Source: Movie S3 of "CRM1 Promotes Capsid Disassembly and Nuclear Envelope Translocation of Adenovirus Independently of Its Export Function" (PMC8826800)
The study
The authors infect human U2OS cells with adenovirus type 5 (Ad5) and test what CRM1 and an intact nucleus do in the early steps of infection, using enucleated cells, mitotic cells, CRM1 mutants and the CRM1 inhibitor leptomycin B (LMB).

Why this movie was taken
It is the LMB-treated condition of live imaging in mitotic cells, which have no intact nuclear envelope; another movie shows infection without LMB. Cells were arrested with Colcemid, which was washed out before infection. Panels, assigned from the merge colours: Alexa 594-labelled Ad5 capsids; chromatin (H2B-tdiRFP); TAF-I GFP, a cellular protein that binds protein VII on incoming viral genomes, so that discrete GFP dots can mark genomes; merge (capsids red, chromatin blue, TAF-I green). Spinning-disk confocal, 100x objective; the methods give stacks every 5 s. The movie's exact start time, frame interval and scale are not stated.

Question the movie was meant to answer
With CRM1 inhibited, do TAF-I dots appear in an infected mitotic cell, and where are they relative to capsids and chromatin over time?

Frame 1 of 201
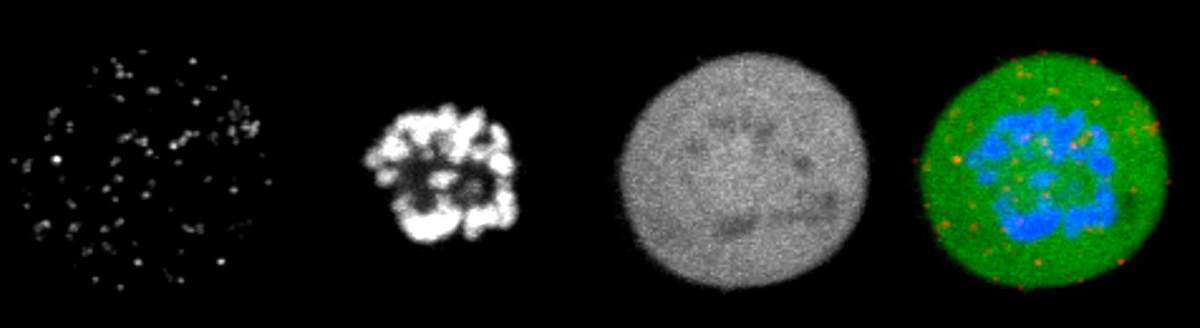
This is a human U2OS cell in mitosis, exposed to Ad5 while leptomycin B blocks CRM1's binding to its export cargo. In interphase cells, Ad5 is known to escape endosomes, ride dynein along microtubules toward the nucleus and dock at nuclear pores. There the capsid comes apart and releases its DNA, packed with protein VII, for import. Here the cell has rounded up and its condensed chromosomes form an irregular, rosette-like ring, as expected in prometaphase after Colcemid washout. With no intact envelope, capsids need not dock at a nucleus or send their genomes through pores, so any effect of LMB would be hard to explain by blocked nuclear export alone.

Capsids already lie at the cell edge, through the cytoplasm and among the chromosomes, so capsids can get close to chromatin. Some may still be inside endosomes or outside the membrane; the capsid label cannot tell these apart. TAF-I, largely nuclear in interphase, fills the whole cell, dimming mainly where the densest chromatin, and probably some organelles, leave it less room. It forms no clear dots, so no genome has detectably exposed protein VII. Capsid signal also cannot distinguish intact particles from emptied shells; only new TAF-I dots would report accessible genomes.

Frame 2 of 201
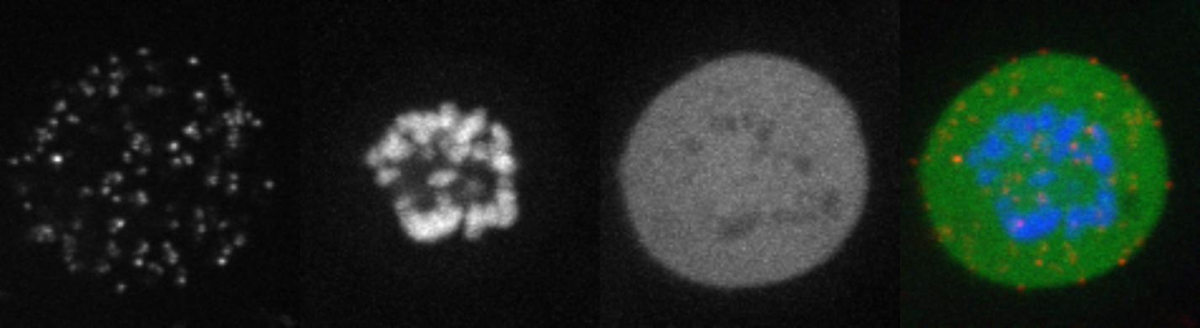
The infected cell stays in prometaphase and no genome has become detectable: TAF-I is still spread through the cell without discrete dots, including around the capsids lying among the chromosomes. Its overall dimming is matched by the chromatin signal, so it is probably a display change rather than loss of TAF-I.

The chromosomes keep almost the same rosette, whereas several capsids among them and in the cytoplasm have shifted, appeared or disappeared. Some others, including several at the cell edge and one over the densest chromatin, stay nearly in place. This mix suggests that some particles are free to move while others are held, perhaps at the plasma membrane, in endosomes or on cell structures. Short motor-driven runs, diffusion and movement through the focal plane could all explain the changes, and one step cannot separate them. Reaching chromatin has so far not been enough to give a TAF-I dot, but one interval says nothing yet about whether LMB is the cause.

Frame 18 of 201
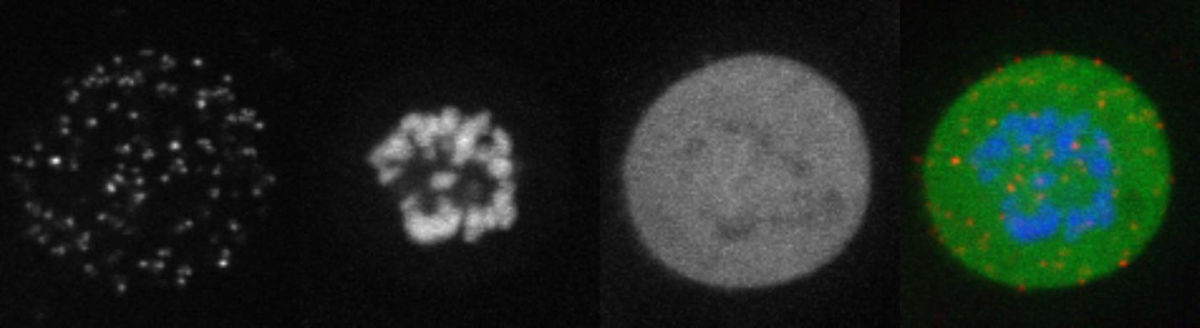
Incoming genomes remain undetectable: TAF-I stays diffuse, with no dot that stands out from the grain, even though capsids keep visiting the space inside the chromosome ring. If no genomes are hidden outside the imaged depth, protein VII is still shielded within capsids, or too little is exposed to gather visible TAF-I.

The capsids now separate more clearly into two behaviours. Many among the chromosomes and in the cytoplasm rearrange repeatedly without building up at one site, as expected from short back-and-forth movements or passage through the focal plane. A bright particle in the peripheral cytoplasm and several at the cell edge hold their positions, so they are probably tethered or enclosed. The particle seen earlier over the densest chromatin is no longer evident there, so that association was not lasting.

The chromosomes barely shift, with no anaphase separation, so the cell remains mitotic. Whether LMB holds the genomes back cannot be judged without the untreated comparison.

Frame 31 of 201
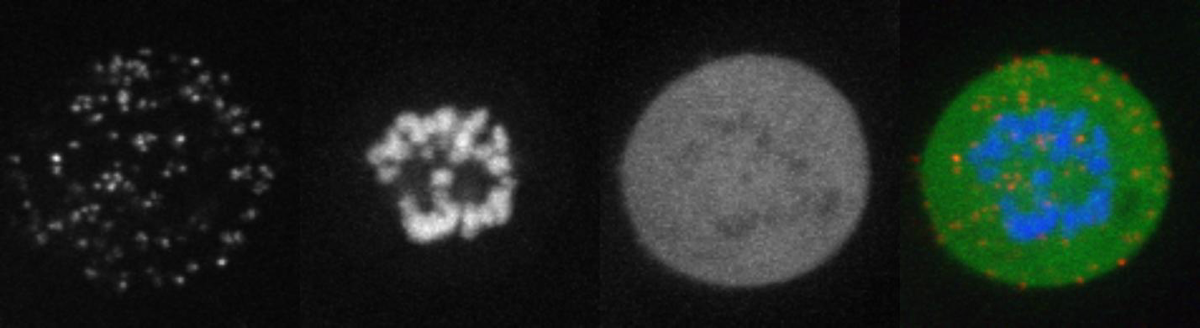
No genome has become detectable: TAF-I stays diffuse, with no dot beside the capsids inside the chromosome ring. Repeated capsid visits to this space therefore still go without visible protein VII exposure in the imaged depth. A faint, capsid-free TAF-I point does recur on one part of the chromosomes. It is probably TAF-I on the cell's own chromatin, since the protein is known at prometaphase centromeres (PMC7518443), but nothing here marks centromeres.

Capsids keep redistributing, and more now lie in the cytoplasm between one side of the ring and the cell edge. This grouping appears only late in the interval, so it could be a brief crowding along shared microtubules or particles crossing the focal plane, rather than lasting recruitment. The bright peripheral particle and several edge particles stay put. A bright capsid signal also recurs at nearly the same place along the ring, fading in between, as a loosely held particle, or successive ones, might do.

The chromosomes only jostle, and the small central piece changes outline without joining the ring, probably from spindle forces or a slight tilt. The cell remains in prometaphase.

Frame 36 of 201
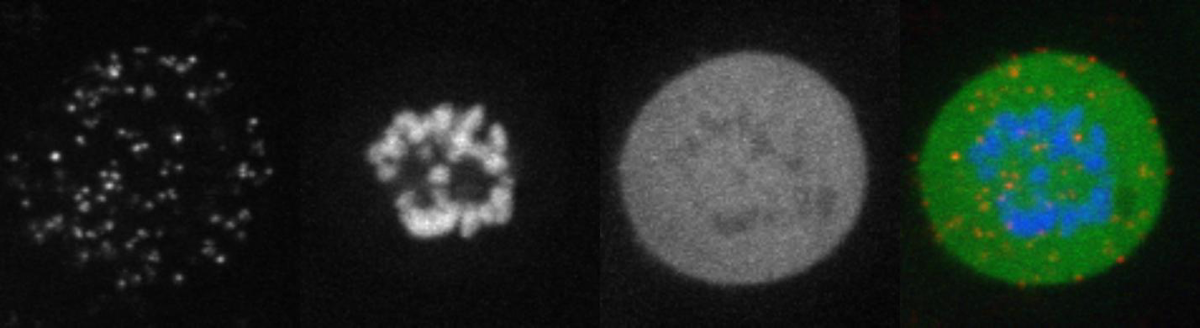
No genome is clearly detectable: TAF-I remains diffuse, with no dot at the capsids that stay beside the chromosomes. It begins to gather faintly on the bright held capsid in the peripheral cytoplasm, which showed no such excess when equally bright in capsid label. That makes bleed-through unlikely, but the point is still close to the grain.

Several capsids around the chromosomes are in fact held. A bright one at the ring's inner edge, a small group at the edge of a gap in the ring and a pair in its hollow keep nearly the same places, while a cluster nearby keeps rearranging. This qualifies my earlier picture of capsids merely visiting this space. The held particles may be caught on spindle microtubules, chromosome surfaces or trapped membranes; the capsid label cannot say which. Even steady proximity to chromatin has therefore not produced visible protein VII exposure.

In contrast, the capsids crowded between the ring and the cell edge thin out within a few frames and shift among themselves, so that grouping was transient, through transport, diffusion or movement out of focus. The chromosomes barely move, and the cell stays in prometaphase.

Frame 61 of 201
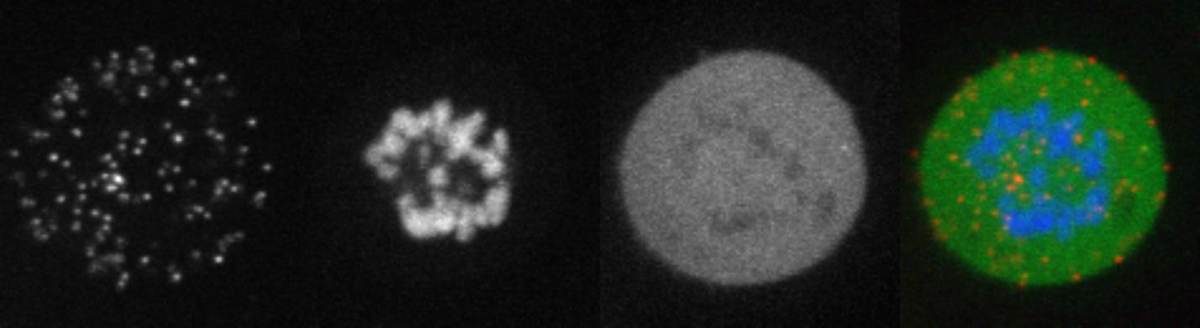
A first accessible genome probably shows itself, away from the chromosomes. Early in the interval TAF-I stands out for several frames on the bright, held peripheral capsid. That particle then parts: a dimmer capsid appears beside it as the bright one loses intensity, and the TAF-I point goes with the dimmer one and recurs there to the end of the interval. The brighter capsid left in place has none. Bleed-through would do the opposite, so the bright particle was probably two or more capsids close together, only one of them with protein VII exposed. TAF-I also brightens twice, briefly, near the opposite cell edge, including in the current frame, each time on a weak capsid signal; neither point yet lasts.

Capsids in a gap at one side of the chromosome ring hold together throughout and pack into a tighter, brighter group, though individual particles shift within it. Dynein-driven gathering along spindle microtubules, or a shared membrane compartment, could do this; the labels cannot decide. None has a clear TAF-I dot. The pair in the hollow and the bright particle at the ring also stay held. The cell stays in prometaphase.

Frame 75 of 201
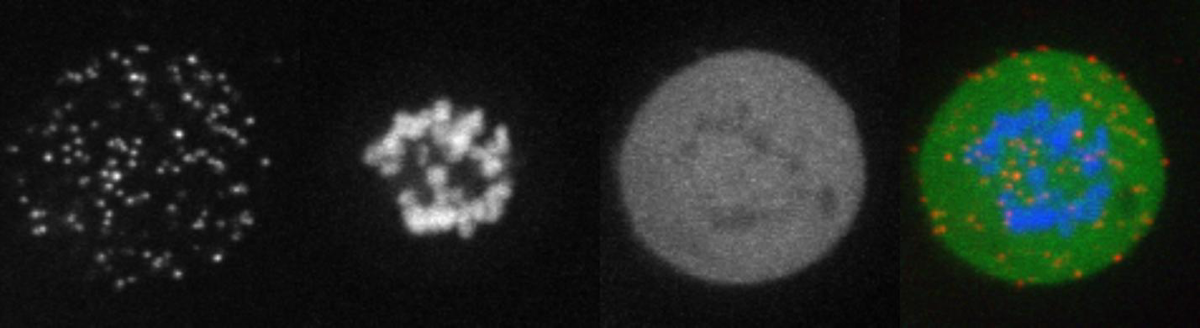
The peripheral candidate genome persists: TAF-I recurs weakly through most of the interval on the dim capsid that parted from the bright one, while the brighter capsid beside it still has none. The point near the opposite cell edge vanishes with its weak capsid signal by the next frame, so it could have been noise or a genome leaving the imaged depth. Beside the chromosomes TAF-I looks diffuse in most views. A weak point begins to recur on a capsid at the edge of the ring, but it is close to the grain.

Capsids there are stably held: the group in the ring's gap, the short arc beside it, the pair in the hollow and the bright particle at the ring keep nearly the same arrangement. The group does not tighten further and looks slightly looser, so its earlier packing was not steady gathering.

Elsewhere, capsid signal forms short strings and loops that differ in every view, one now crossing the chromosomes at the ring's side. Held particles stay compact, so each string may be one mobile capsid caught at successive positions if stacks were projected; my earlier crowding between ring and edge could partly be this. Winding paths suggest diffusion or motors switching direction.

The cell remains in prometaphase.

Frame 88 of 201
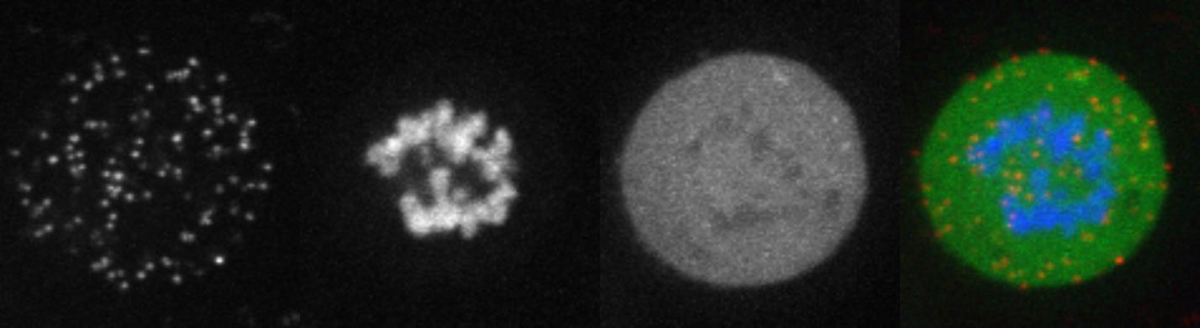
Protein VII is probably becoming accessible on a few more capsids. By the end of the interval, TAF-I concentrates into a short bright streak in the peripheral cytoplasm, well away from the chromosomes. A short capsid string lies at the same place with a similar outline, so TAF-I and capsid could be moving together, as expected if a capsid has exposed protein VII without releasing its genome. Brighter capsids, including one held at the cell edge, have no matching TAF-I signal, which makes simple bleed-through less likely.

Beside the chromosomes, the bright ring particle and the pair in the hollow stay held, with a third particle often joining the pair, while the group in the gap reshuffles without dispersing. No dot is clear there in single views, but weak TAF-I points recur on capsids in the gap, at the ring's inner edge and along its side more often than chance placement would give. Exposure may therefore be starting here too, at a level close to the grain. The small central chromosome piece now touches one side of the ring, so the chromosomes are slowly rearranging, though the cell remains in prometaphase.

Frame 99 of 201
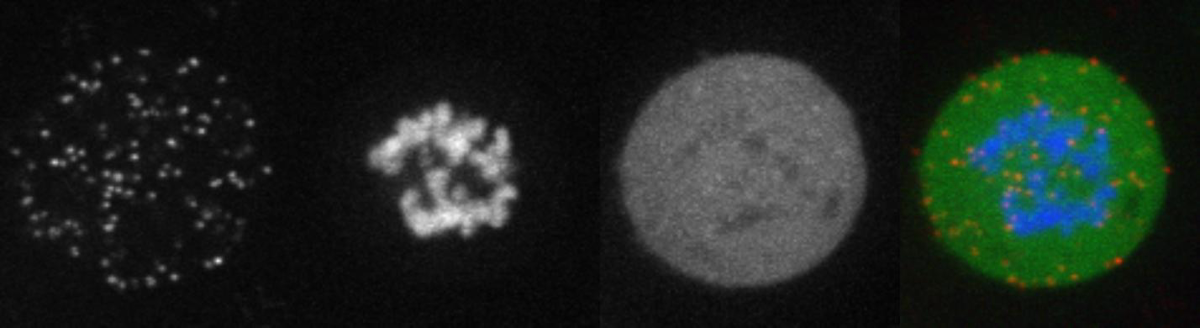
Protein VII is probably accessible, weakly, on several held capsids beside the chromosomes. TAF-I points recur in most frames on capsids in the ring's gap, at its inner edge and along its side, each faint in a single view but too regular for grain. The peripheral candidate is briefer: TAF-I gathers into a compact point at nearly the same site just after the last view, again on capsid signal, and fades there within a few frames. It may have left the imaged depth, since the local capsids also move and dim.

These points coincide with capsids, which fits shells that have opened enough for TAF-I while the genome is still in or near them. Brief accumulation of TAF-I on another structure remains possible for the passing ones. The bright held edge capsid has no matching dot.

Beside the chromosomes, the ring particle, the trio in the hollow and much of the gap group stay held, while strings and loose groups elsewhere keep changing shape. The cell remains in prometaphase. If the candidates are real, LMB does not block all exposure, and exposure can occur both near chromatin and away from it.

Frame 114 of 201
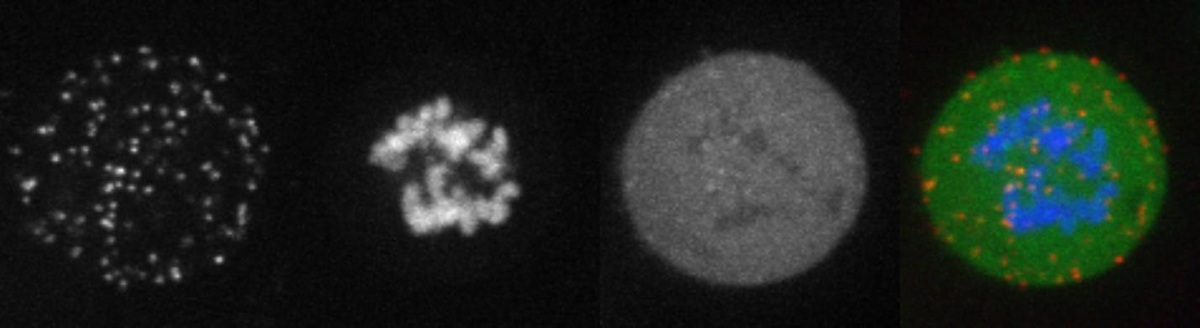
TAF-I now marks more capsids, about 8% of those inside the cell against under 1% expected by chance. The strongest case is brief: early in the interval a bright dot lies directly on a capsid in the peripheral cytoplasm for a few frames and then weakens as the local capsid signal shifts and dims. The capsid in the ring's gap now carries a point in every frame and is clear at the end. Brighter capsids have no such dot, so bleed-through is unlikely and partial exposure of protein VII in or near the shell fits best.

A different dot emerges late on the chromosomes beside the ring's inner edge, with no capsid on it. It could be a genome that has left its shell, but TAF-I also sits at prometaphase centromeres (PMC7518443), and similar capsid-free dots occur on chromosomes in the study's cell with an empty capsid panel (Movie S4). It cannot be counted as viral.

The gap group and the line of capsids along the ring's edge stay held. The trio in the hollow becomes a pair, and the bright ring particle parts into two dimmer capsids, one of which stays near the same site. It was therefore probably two capsids together. The cell remains in prometaphase.

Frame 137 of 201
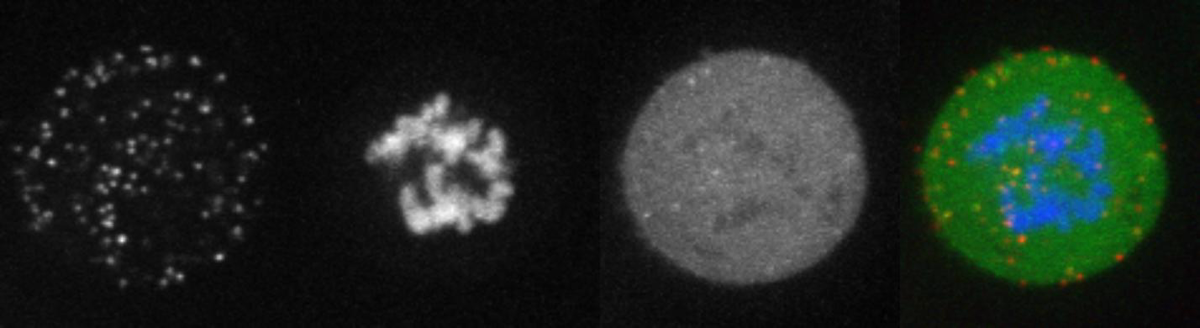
TAF-I now holds three steady points beside the chromosomes, and they differ in kind. One lies on the capsid group in the ring's gap and one on a held capsid at the ring's inner edge, so protein VII is probably accessible there in or very near the shells. The third, broad and at times the brightest, lies on chromatin beside the inner edge and has no capsid on it in any frame. It is the lasting capsid-free dot one would look for after genome release. But similar dots occur on chromosomes without detectable capsids (Movie S4), and TAF-I is known at prometaphase centromeres (PMC7518443), so the cell's own chromatin is the simpler source.

From early in the interval, TAF-I also repeatedly gathers at the cell periphery, once as a short streak and finally as a pair of points close to capsids, as moving particles might produce. About 12% of capsids now carry a TAF-I point, against about 1% by chance.

The bright held edge capsid and a bright cytoplasmic one lack matching dots, which argues against simple bleed-through. Partial opening without clear separation, near chromatin and far from it, fits best. One further capsid-free point in the last view is too new to count. The cell remains in prometaphase.

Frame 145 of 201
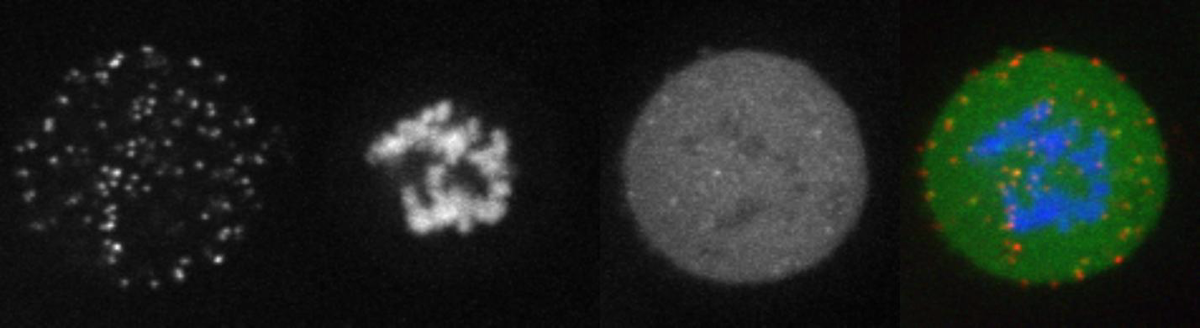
Protein VII looks stably accessible at the capsid group in the chromosome ring's gap: TAF-I holds a compact dot there in every frame, and it stands out most clearly at the end. This is the strongest candidate genome so far. The dot stays on a held capsid while brighter ones in the cytoplasm and at the cell edge show no matching signal, so bleed-through is unlikely. The genome has probably been opened to TAF-I without leaving its shell, though a genome freed only a short distance away would look the same. A second, weaker dot also persists on a held capsid at the ring's inner edge.

The capsid-free dot on the chromosomes nearby persists as well, somewhat weaker than before. It moves with the chromatin and could be the cell's own TAF-I or a released genome; the labels cannot separate these.

At the periphery the earlier pair does not last, but TAF-I flares brightly once more on a capsid for a single frame, and fainter points come and go, mostly with weak capsid signal. The chromosomes remain in prometaphase, with no TAF-I accumulation along their length beyond such local dots.

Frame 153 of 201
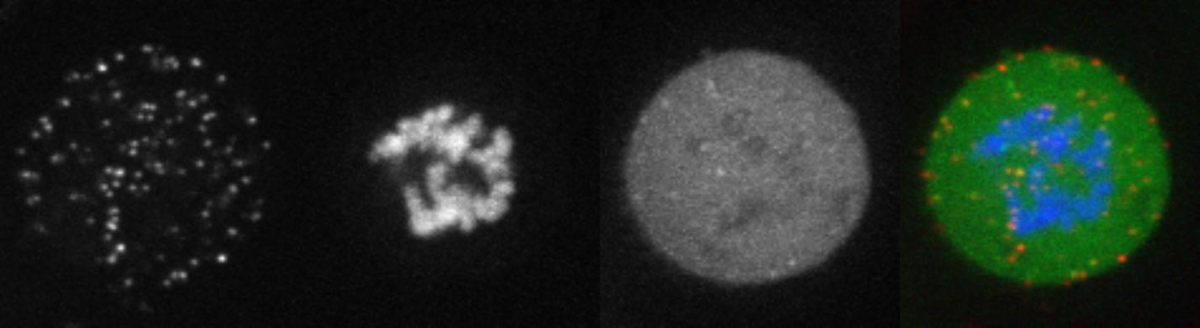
Protein VII remains accessible at the capsid group in the gap of the chromosome ring. TAF-I keeps a dot there in every frame with little change in strength, so small dips in single views more likely reflect noise or depth than loss of the genome. The capsids there also hold their arrangement, so the viral DNA still appears to be with, or very near, its shell.

TAF-I signal near the ring's inner edge comes from two neighbours: a compact point on a held capsid, and a broader dot on the chromosomes with no capsid. Both persist. Only the first can be assigned to an opened capsid; the second may belong to the cell's own chromatin.

In the last two views, TAF-I gathers into a short streak in the peripheral cytoplasm. One end lies on a capsid and the other has little capsid signal. A moving genome, or one opened capsid seen at successive positions, could do this, but the streak is too new to count as release. Other points flicker out. The chromosomes remain in prometaphase.

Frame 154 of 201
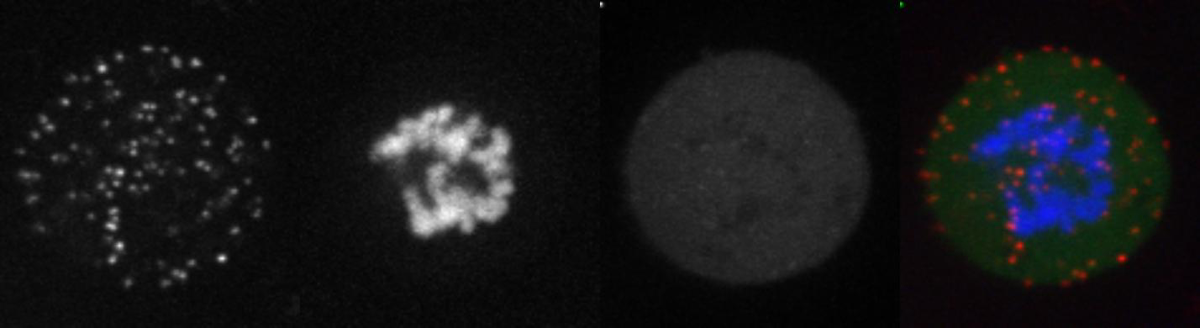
The cell has not lost TAF-I: its signal drops evenly across the whole cell in one step, while the capsids and chromosomes keep their brightness and arrangement. A bright speck appears outside the cell in the TAF-I channel at the same moment, so the display was probably rescaled to it. Neither protein loss nor LMB need be invoked, and faint dots are now harder to judge.

Even so, TAF-I still shows a weak point at the capsid group in the gap of the chromosome ring, so protein VII probably remains accessible there, close to a held capsid. The broader point near the ring's inner edge lies on the chromosomes without a capsid, so its source stays uncertain. The peripheral streak is no longer evident as a streak; at most a faint point remains where its capsid-bearing end lay, and the dimming alone could hide the rest. This neither supports nor excludes a moving genome. The chromosomes remain in prometaphase.

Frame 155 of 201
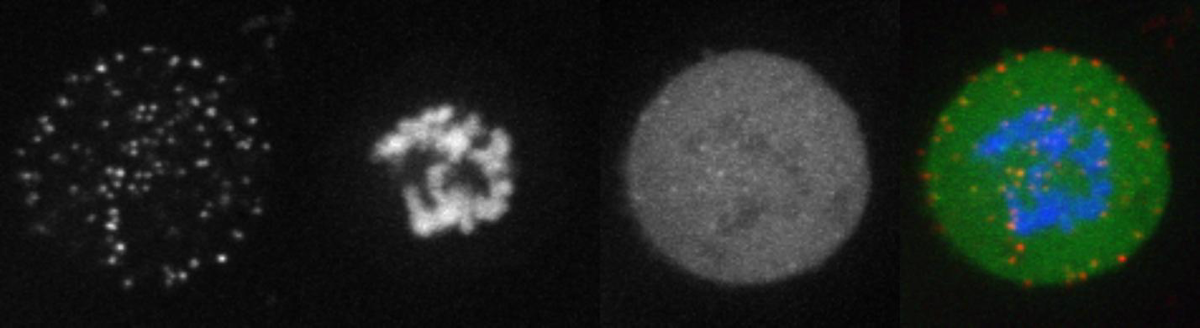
The TAF-I pool is intact: its diffuse signal returns to the earlier level in a single step as the bright speck outside the cell vanishes, which confirms that the dimming was display scaling and not protein loss.

With contrast restored, TAF-I still marks the capsid group in the gap of the chromosome ring, its clearest dot lying on a held capsid exactly where the weak point survived before. Protein VII therefore probably stays accessible there, with the genome still in or very near its shell. The broader point near the ring's inner edge also persists and looks sharper, but it lies on chromatin with no capsid. Its return shows a stable accumulation, not that it is viral. A few fainter points appear in the gap, in the ring's hollow and at a peripheral capsid; most could be grain and need to persist.

The peripheral streak is not evident even at this contrast. A faint TAF-I point lies on a capsid near one of its ends, which fits a capsid-bound candidate better than lasting genome release. The chromosomes remain in prometaphase.

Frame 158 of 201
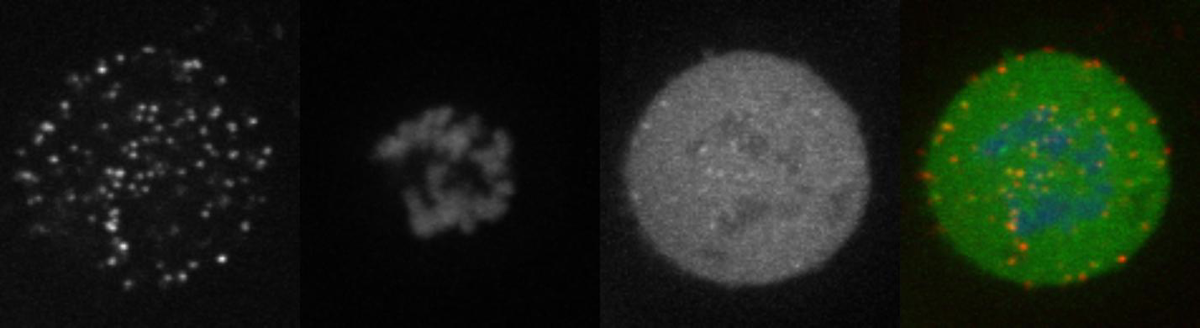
Protein VII still looks accessible beside the chromosomes, and probably on more than one capsid: nearly a fifth of the capsids inside the cell now carry a TAF-I point, against about 1% by chance. TAF-I keeps points at the capsid group in the gap of the chromosome ring, which stand out at the end as a short row of dots on or beside held capsids. Others lie on held capsids at the ring's inner edge and along its side. At the cell periphery, TAF-I also gathers on a bright capsid in the latest view, while the brightest edge capsid still has no matching dot, so simple bleed-through remains unlikely. These genomes still appear partly opened but close to their shells. The peripheral point is new and needs to persist.

One dot does last without a capsid: it stays bright on the chromosomes beside the inner edge. It may be the cell's own chromatin-bound TAF-I, so it does not show release.

The chromosomes have not lost histone or decondensed: H2B dims uniformly in one step while their outline stays the same, so this is probably a display or illumination change. The cell remains in prometaphase.

